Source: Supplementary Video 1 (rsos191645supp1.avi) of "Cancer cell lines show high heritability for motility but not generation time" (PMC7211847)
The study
The authors grow four human cancer cell lines as monolayers in 24-well plates, film them by time-lapse microscopy, track individual cells and their relatives by hand-marked positions, and estimate how far cell speed and generation time are inherited within clonal families.

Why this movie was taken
It is an example of the lineage tracking. The cells are HT1080 (human fibrosarcoma), untreated; the file caption does not name the line, but the tracks match a figure panel that does. Single grey-scale panel; no fluorescent marker is mentioned and the type of illumination is not stated. Coloured overlays come from the tracking software: a numbered triangle marks a tracked cell's current position and a line its path, with a separate number and colour for each tracked cell. Other cells are untracked. Images were taken every 20 min; the figure legend gives 11 h 40 min of tracking within a 72 h observation. No clock is printed. Scale bar 100 µm.

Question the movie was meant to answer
How does a tracked cell, and any descendants it has, move and behave over time?

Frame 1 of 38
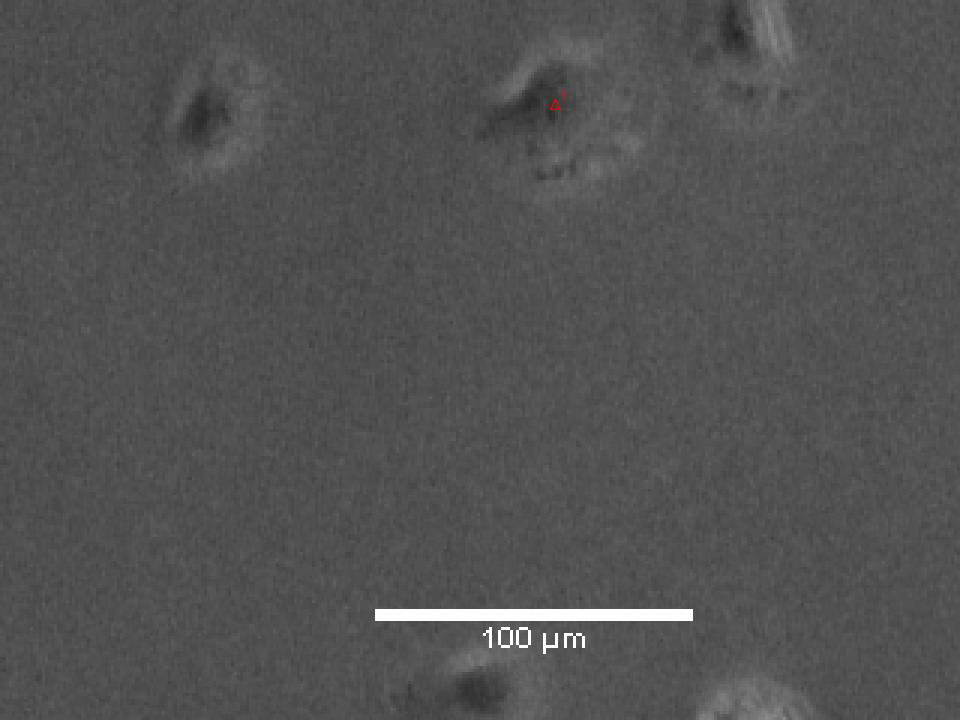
HT1080 fibrosarcoma cells are sparsely settled on the plastic here and migrate as individuals rather than as a connected sheet. From other work, such cells crawl by Rac- and Arp2/3-driven actin assembly, which pushes out a flat lamella. Integrin adhesions grip the substrate, and myosin II contraction pulls up the rear. Before division a cell normally rounds up, loosens its adhesions and splits, and its two daughters then respread and move off. The experiment asks how much of a cell's speed and generation time its descendants share, so each path and any division must be followed by hand.

Cell 1 is well spread and already looks polarised: a broad, thin, granular skirt about 50 µm across fans out on one side of a thick, dark body, which tapers to a point on the other. The skirt is probably the leading lamella and the point a retracting tail, but a single frame cannot show direction, and no path has yet been drawn. Cell 1 is not rounded for mitosis, so it is probably in interphase. Its nearest visible neighbours lie roughly 60 and 110 µm away, and a wide cell-free area lies beside it, so crowding should barely constrain its movement.

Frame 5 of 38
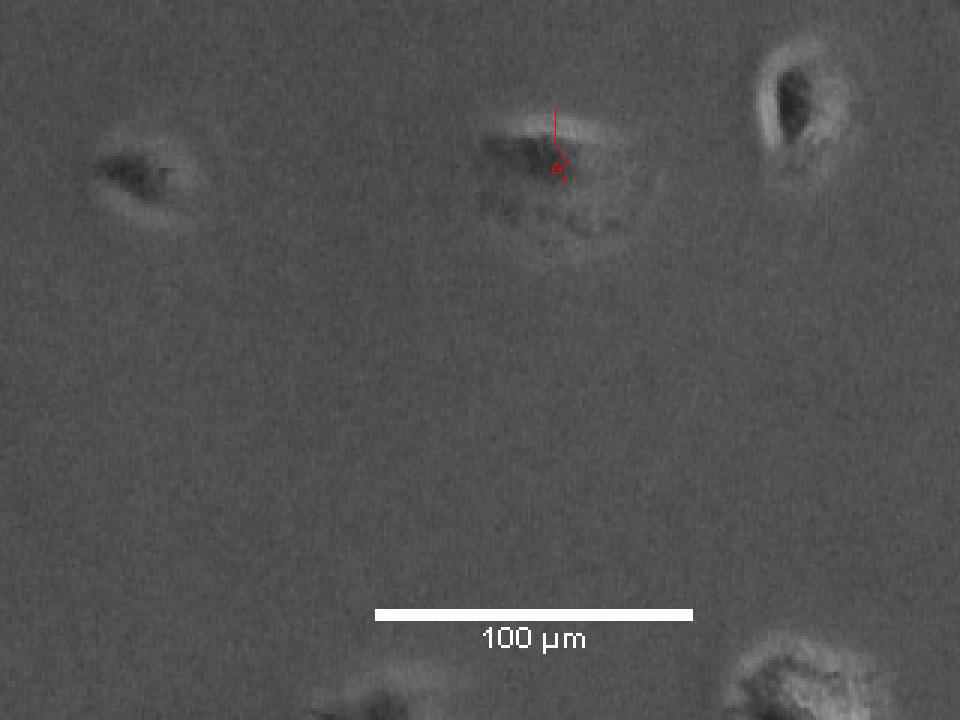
Cell 1 is crawling steadily into the open space, led by its broad skirt, so the movement now supports the earlier guess that this skirt is the leading lamella. Its track covers about 22 µm in 80 min and ends about 20 µm from the start, roughly 0.3 µm/min with only a small sidestep, so its polarity is persisting. The thick body now lies as a band across the rear, with the thin granular lamella fanned ahead. Probably actin assembly keeps extending the front while myosin II draws the body after it. The tapered point seen earlier lay to the flank rather than directly behind, so it was probably a side attachment, not the main tail.

Cell 1 stays spread and unsplit, with no sign of mitosis. The neighbour on one side elongates, becomes compact, then spreads again as a single cell, so that rounding was not division. The cells' differing directions argue against stage drift as the main cause.

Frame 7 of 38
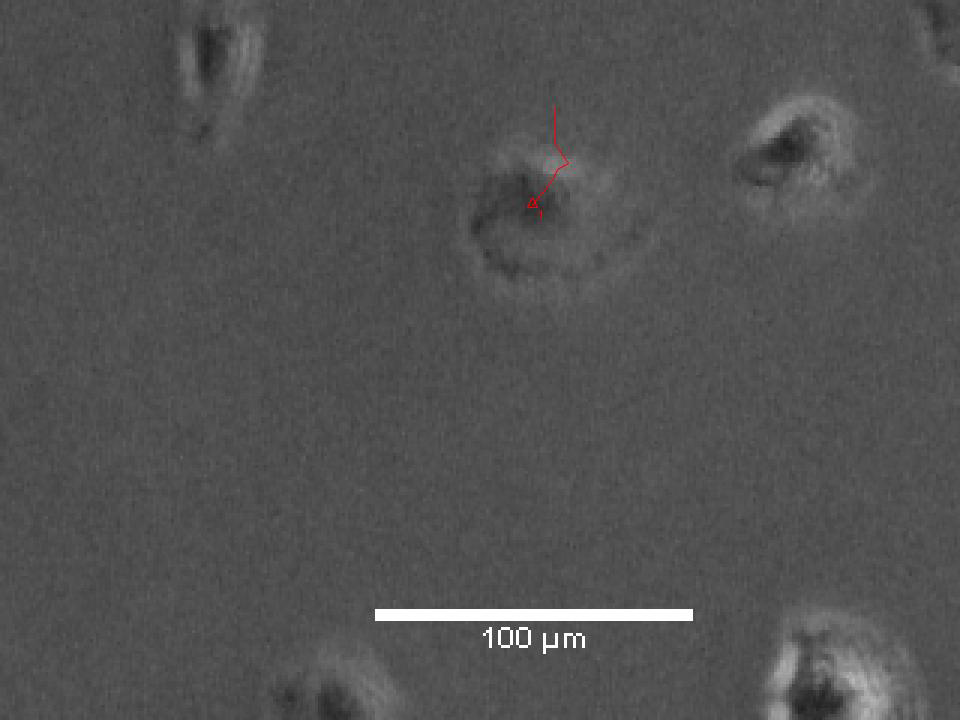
Cell 1 keeps crawling into open space, but its path has veered toward one flank and its speed is uneven. It covers only about 4 µm in the first 20 min and about 10 µm in the next, ending roughly 31 µm from its start. Its body changes from a rear band into a more compact mass on that flank, while the lamella stays spread and develops a dark curved margin, probably ruffles or thickened lamella at the leading edge. The slow and then fast steps could reflect adhesions holding before releasing under myosin II tension, though hand marking adds error to single steps.

The neighbour on the far side from the closest one appears to move much faster, about 45 µm in 40 min. It is compact on the way and then stretched along its course, assuming it is the same cell. The nearest neighbour reorients and broadens into a fan. Speed thus differs greatly between cells sharing the same conditions, which is the variation the study sets out to partition. No cell divides.

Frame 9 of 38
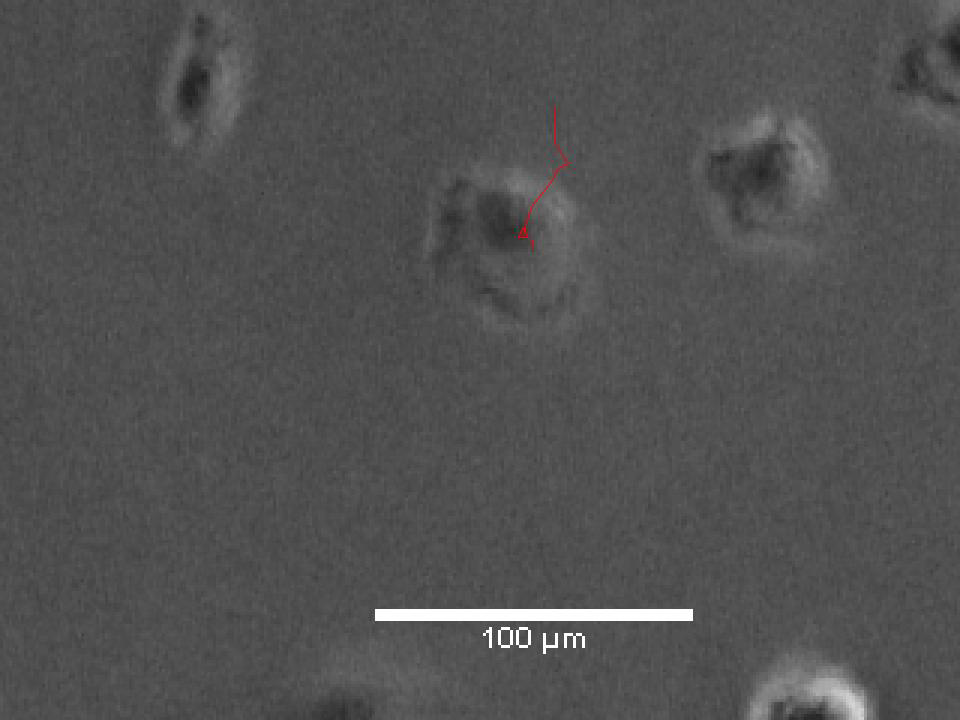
Cell 1 keeps crawling the same way but reshapes its front as it goes, so protrusion now favours the flank its path had veered toward. Its edge there advances by roughly 10 µm and gains a dark ridge, while the thin lamella on the flank facing its nearest neighbour withdraws, leaving the cell rounder in outline. Probably Rac-driven actin assembly is concentrating on the first flank while weakly attached lamella on the other is pulled in. The track gains about 6 and then 4 µm, ending some 41 µm from its start. Cell 1 stays flat and single.

The nearest neighbour spreads its lamella more evenly around its body and shifts about 12 µm. The far neighbour becomes compact, moves quickly, then stretches out and partly doubles back, without splitting. That reversal shows active movement, but most visible cells shift in a broadly similar direction overall, so the earlier argument against stage drift is weaker here and a small contribution cannot be excluded.

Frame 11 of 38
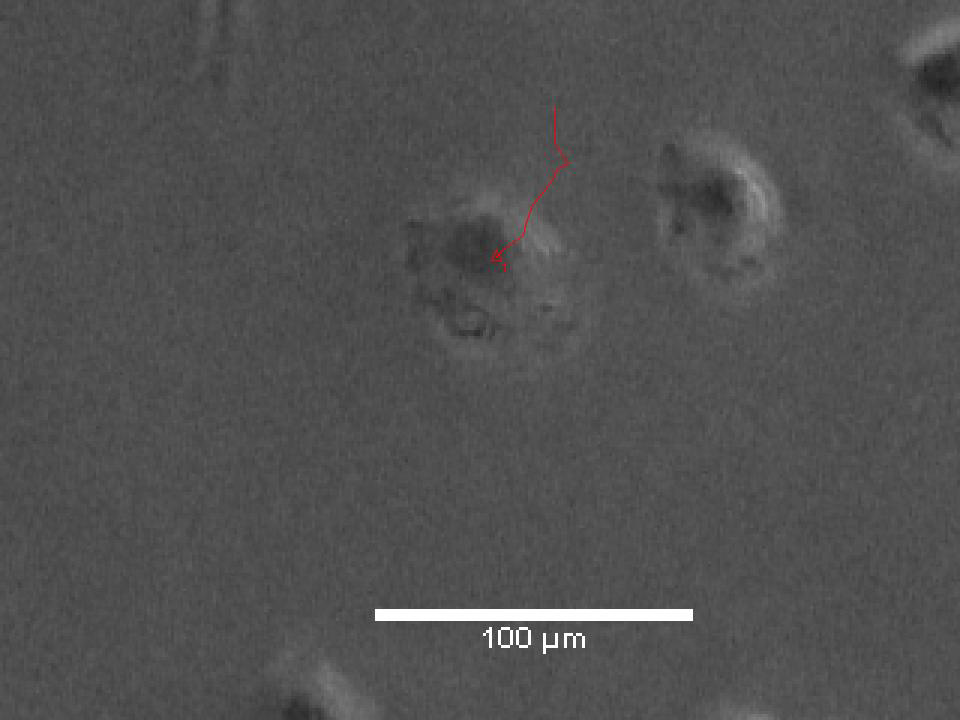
Cell 1 keeps persisting toward the flank it had turned to, while spreading wider at the front. Its track gains about 8 and then 3 µm, ending roughly 50 µm from its start. The front margin advances by around 10 µm while the thick body follows behind it, so protrusion and body movement remain coupled. The dark ridge along the margin breaks into patches, one of them ring-shaped. These are probably ruffles folding up where new lamella fails to attach firmly; the ring could also be a closing ruffle that engulfs fluid, but it appears in one frame only. Cell 1 stays flat and undivided.

The nearest neighbour now moves toward cell 1, about 17 µm in 40 min, with a ragged leading side and a smooth curved rear, and narrows the gap to about 20 µm. Neither cell visibly responds to the other yet. The far neighbour leaves the field the opposite way, trailing thin processes, which shows active migration whatever small drift the others share.

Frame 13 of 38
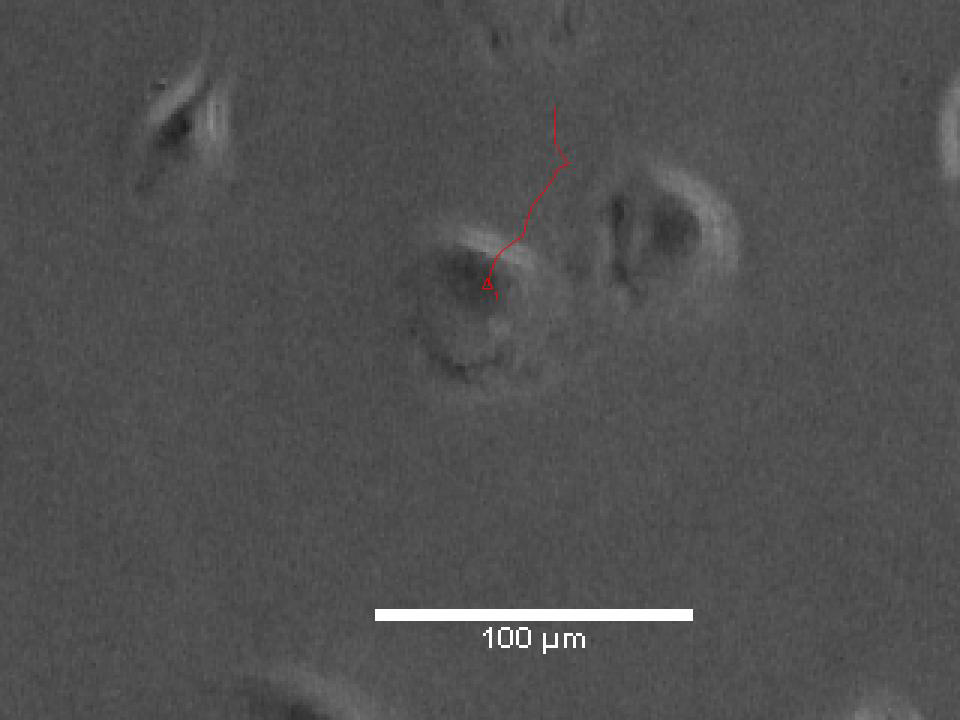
Cell 1 keeps migrating but steers back toward its original heading, and protrusion moves with it. Its ruffled flank is pulled in, while the lamella ahead advances by roughly 10 µm and its dark patches merge into a curved ridge, probably ruffling near the leading edge. The smooth rear follows closely, consistent with myosin II contraction keeping pace with actin-driven extension. The track gains about 9 µm, ending roughly 60 µm from its start. Cell 1 remains spread and undivided.

The nearest neighbour moves another 16 µm or so toward cell 1, building a ruffle-like ridge along its facing edge. The margins are now only a few micrometres apart and their thin lamellae may touch, but neither cell clearly recoils.

A fast cell enters where the far neighbour left, moving about 25 µm in 20 min; if it is the same cell, its exit was only a brief excursion. Several cells share part of cell 1's displacement, so slight drift remains possible.

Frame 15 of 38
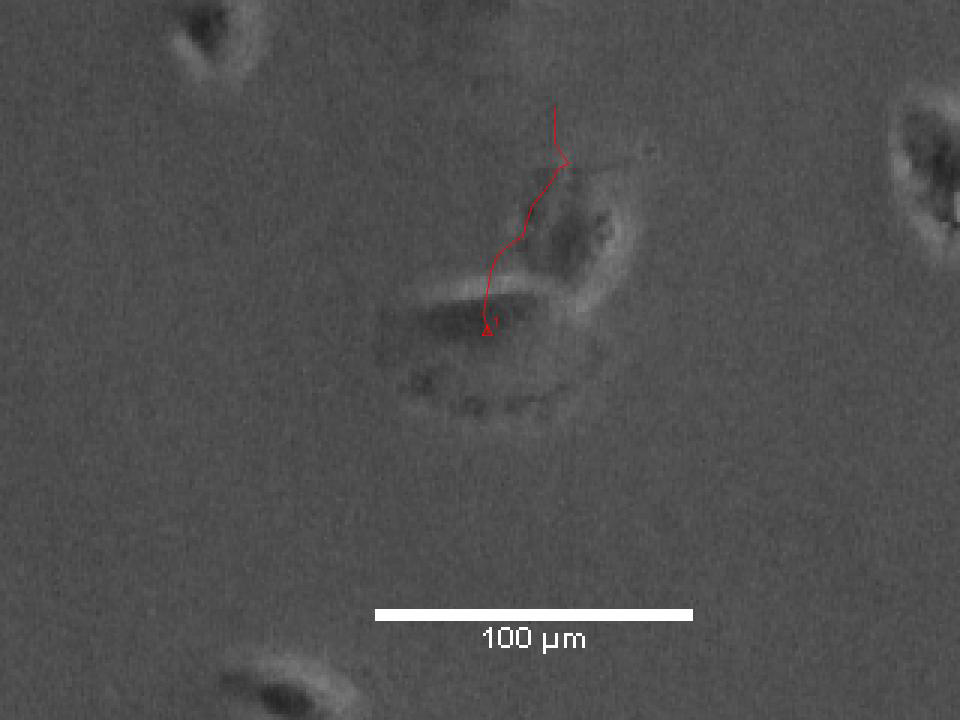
Cell 1 and its nearest neighbour have now met, and cell 1 keeps crawling on its heading instead of stopping. Its track gains about 9 and then 5 µm, ending roughly 73 µm from its start. As their lamellae come together the boundary becomes hard to trace; then cell 1 broadens from about 50 to 70 µm into a fan, with a band-like body behind and patchy ruffles along the free front. Its protrusion is thus concentrated away from the contact, which fits contact inhibition of locomotion, where touching locally suppresses Rac, but cell 1 already faced that way, so this is only suggestive.

The neighbour does not recoil. It advances about 30 µm, narrows and slides against cell 1's rear onto ground cell 1 has vacated, leaving a thin trailing process, probably a retraction fibre. Neither cell rounds or divides.

The fast cell moves over 30 µm the opposite way, so shared drift cannot account for these paths.

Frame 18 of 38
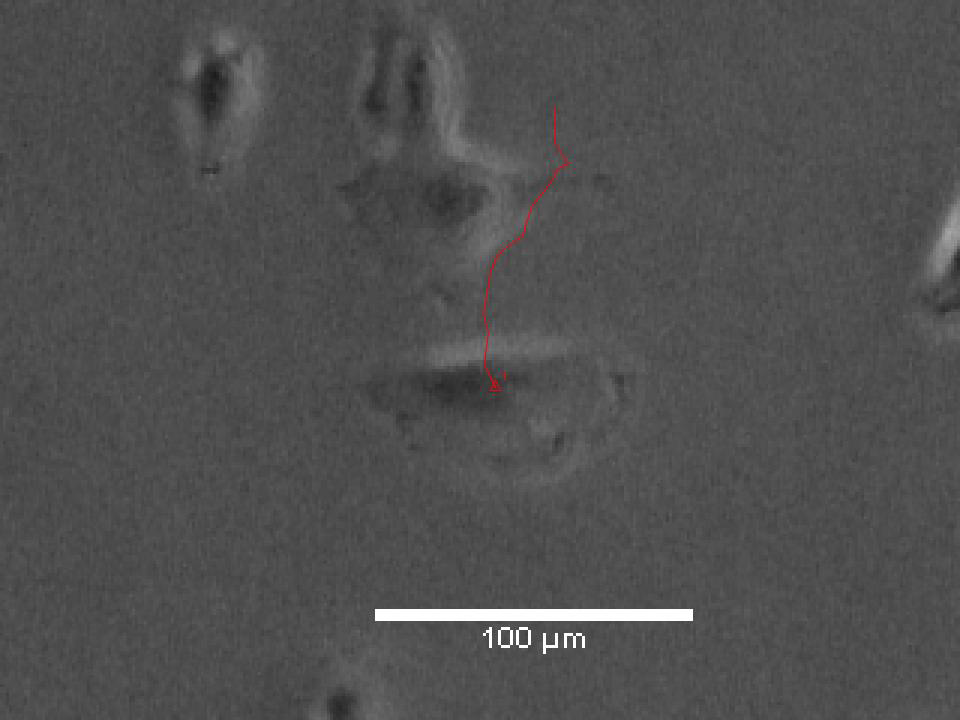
Cell 1 parts from its neighbour and keeps crawling as a broad half-moon, which hints that the encounter did little to its polarity. Its track gains about 18 µm in uneven steps of 7, 4 and 8 µm, ending roughly 90 µm from its start. Front and rear both advance about 20 µm, so protrusion and contraction stay coupled, and the cell remains spread and undivided.

The neighbour swings alongside cell 1's rear, stretches, then breaks away and spreads sideways, opening a gap of about 20–25 µm. This could be a delayed contact inhibition of locomotion, but cell 1's steady departure would open the gap too, and in one study HT1080 cells that collided with each other kept moving forward rather than being repelled (PMC6589087). The neighbour now abuts material arriving behind it, one cell or two.

At the field edge, an untracked cell rounds to about 25–30 µm and appears 20 min later as two smaller, touching rounded bodies: probably the first division seen here. A flatter cell lies nearby by the end, probably a respreading daughter; the other is not visible.

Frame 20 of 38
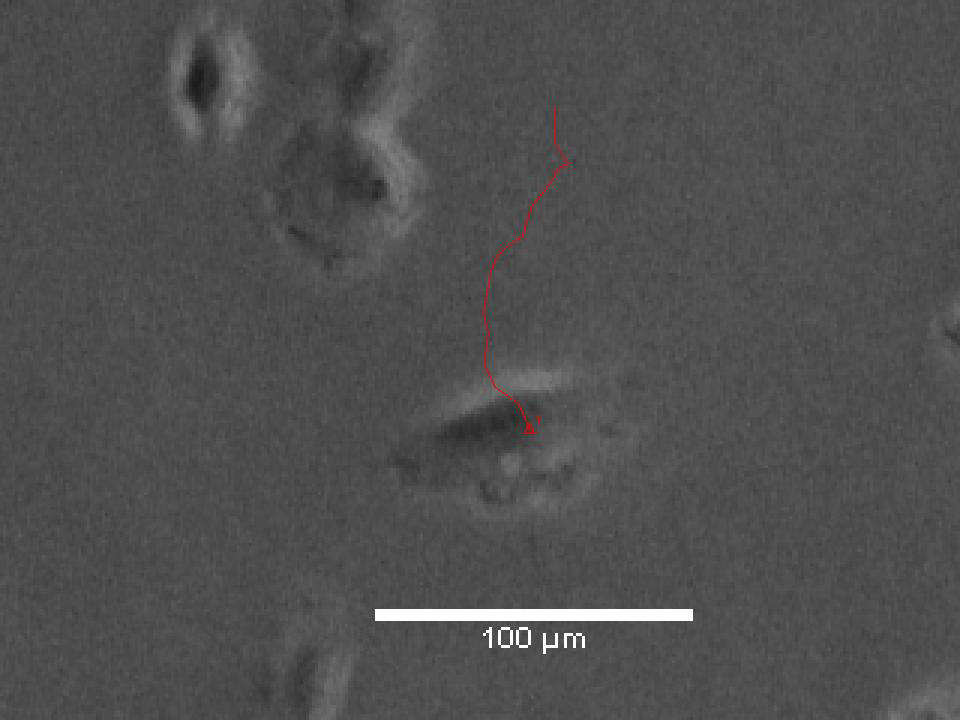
Cell 1 keeps crawling but steers toward the flank away from its neighbour, and its body axis tilts with the turn. Its track gains about 9 µm in each 20 min, ending roughly 100 µm from its start, but front and rear advance only 10 µm or so. The mark has shifted from within the body to one end of it, so the track probably overstates the move. The cell narrows slightly, and its ruffle patches rearrange between frames and gather along the front, probably as Rac-driven protrusion shifts toward the new heading. It remains spread and undivided.

The neighbour polarises sideways, its body moving about 10 then 17 µm, with a smooth curved rear and a dark ruffle-like arc at the opposite margin. The gap widens to over 30 µm. Diverging paths suit contact inhibition of locomotion, but the neighbour still abuts the cell or cells behind it, which may also be steering it.

The compact cell beyond pulls in its trailing margin and narrows without splitting. That could be ordinary retraction or early mitotic rounding.

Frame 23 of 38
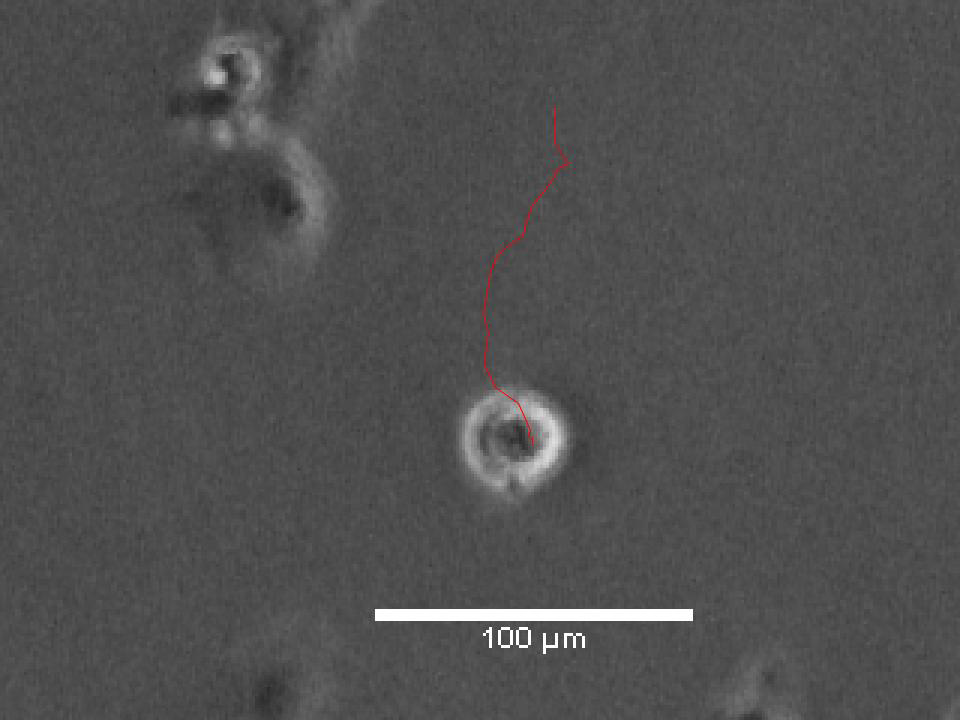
Cell 1 stops crawling and rounds up, almost certainly to enter mitosis. Its track adds only about 2, 3 and 0 µm per 20 min, and its mark disappears, perhaps because the parental record ends here. Still broad at first, the cell draws its lamella in to about 45 µm across, then becomes a bright-rimmed sphere of about 30 µm, with most of the change in the last 40 min. In other cells, CDK1 triggers this by dismantling adhesions while RhoA-driven myosin II stiffens the cortex, making room for the spindle and erasing front-rear polarity. The smooth outline argues against apoptotic blebbing, but no daughters have formed yet.

The compact cell beyond also rounds, which favours early mitosis over ordinary retraction, and then becomes irregular with bright bulges. It may be dividing, but two daughters cannot be made out, and blebbing or death remains possible.

The neighbour crawls almost 30 µm away, rear smooth, so cell 1 rounds up without contact.

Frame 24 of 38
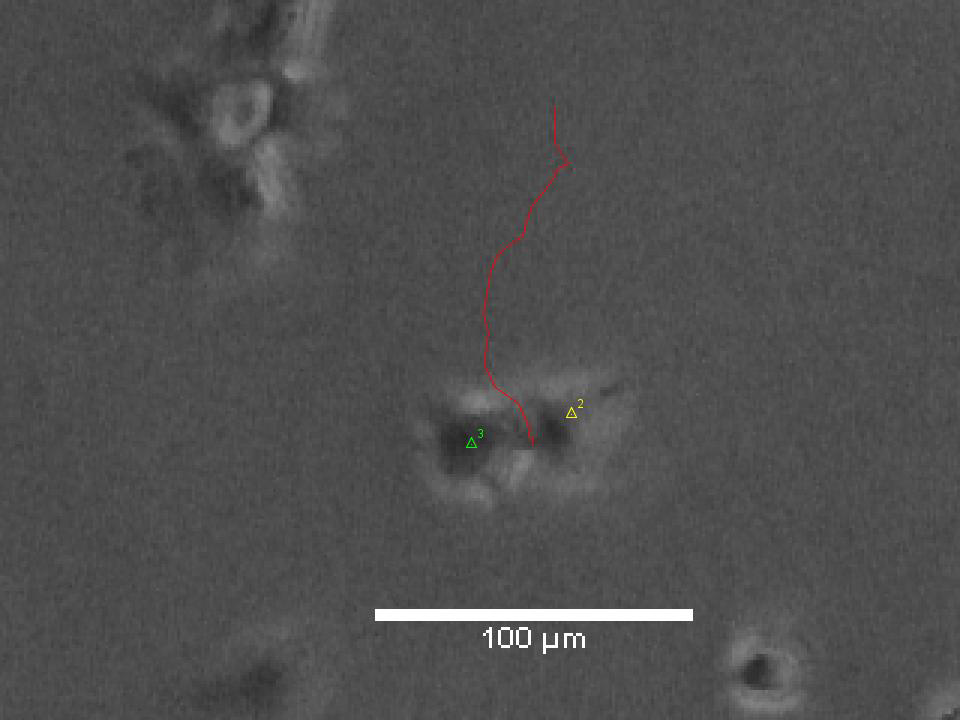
Cell 1 has divided, so its rounding was mitotic and its mark vanished because the parental record ended. Within 20 min the sphere is replaced by two adjoining cells, tracked as 2 and 3, with dark bodies about 27 µm apart across the mother's recent heading. Anaphase and cytokinesis therefore fell between images. In other cells, RhoA drives an actomyosin ring that pinches the cell in two as integrin adhesions reform and Rac-driven spreading resumes.

Both daughters have already lost the bright rim of a rounded cell and flattened, spanning about 70 µm together. Cell 2 has the broader thin skirt, facing away from its sister, while cell 3 is more compact; this may only be a difference in timing. Their boundary is unclear, so a midbody bridge could remain. Their generation clocks start here; cell 1's birth was not filmed.

The irregular cell beyond, now pressed against the former neighbour, shows one ring-like body, so its fate stays unresolved.

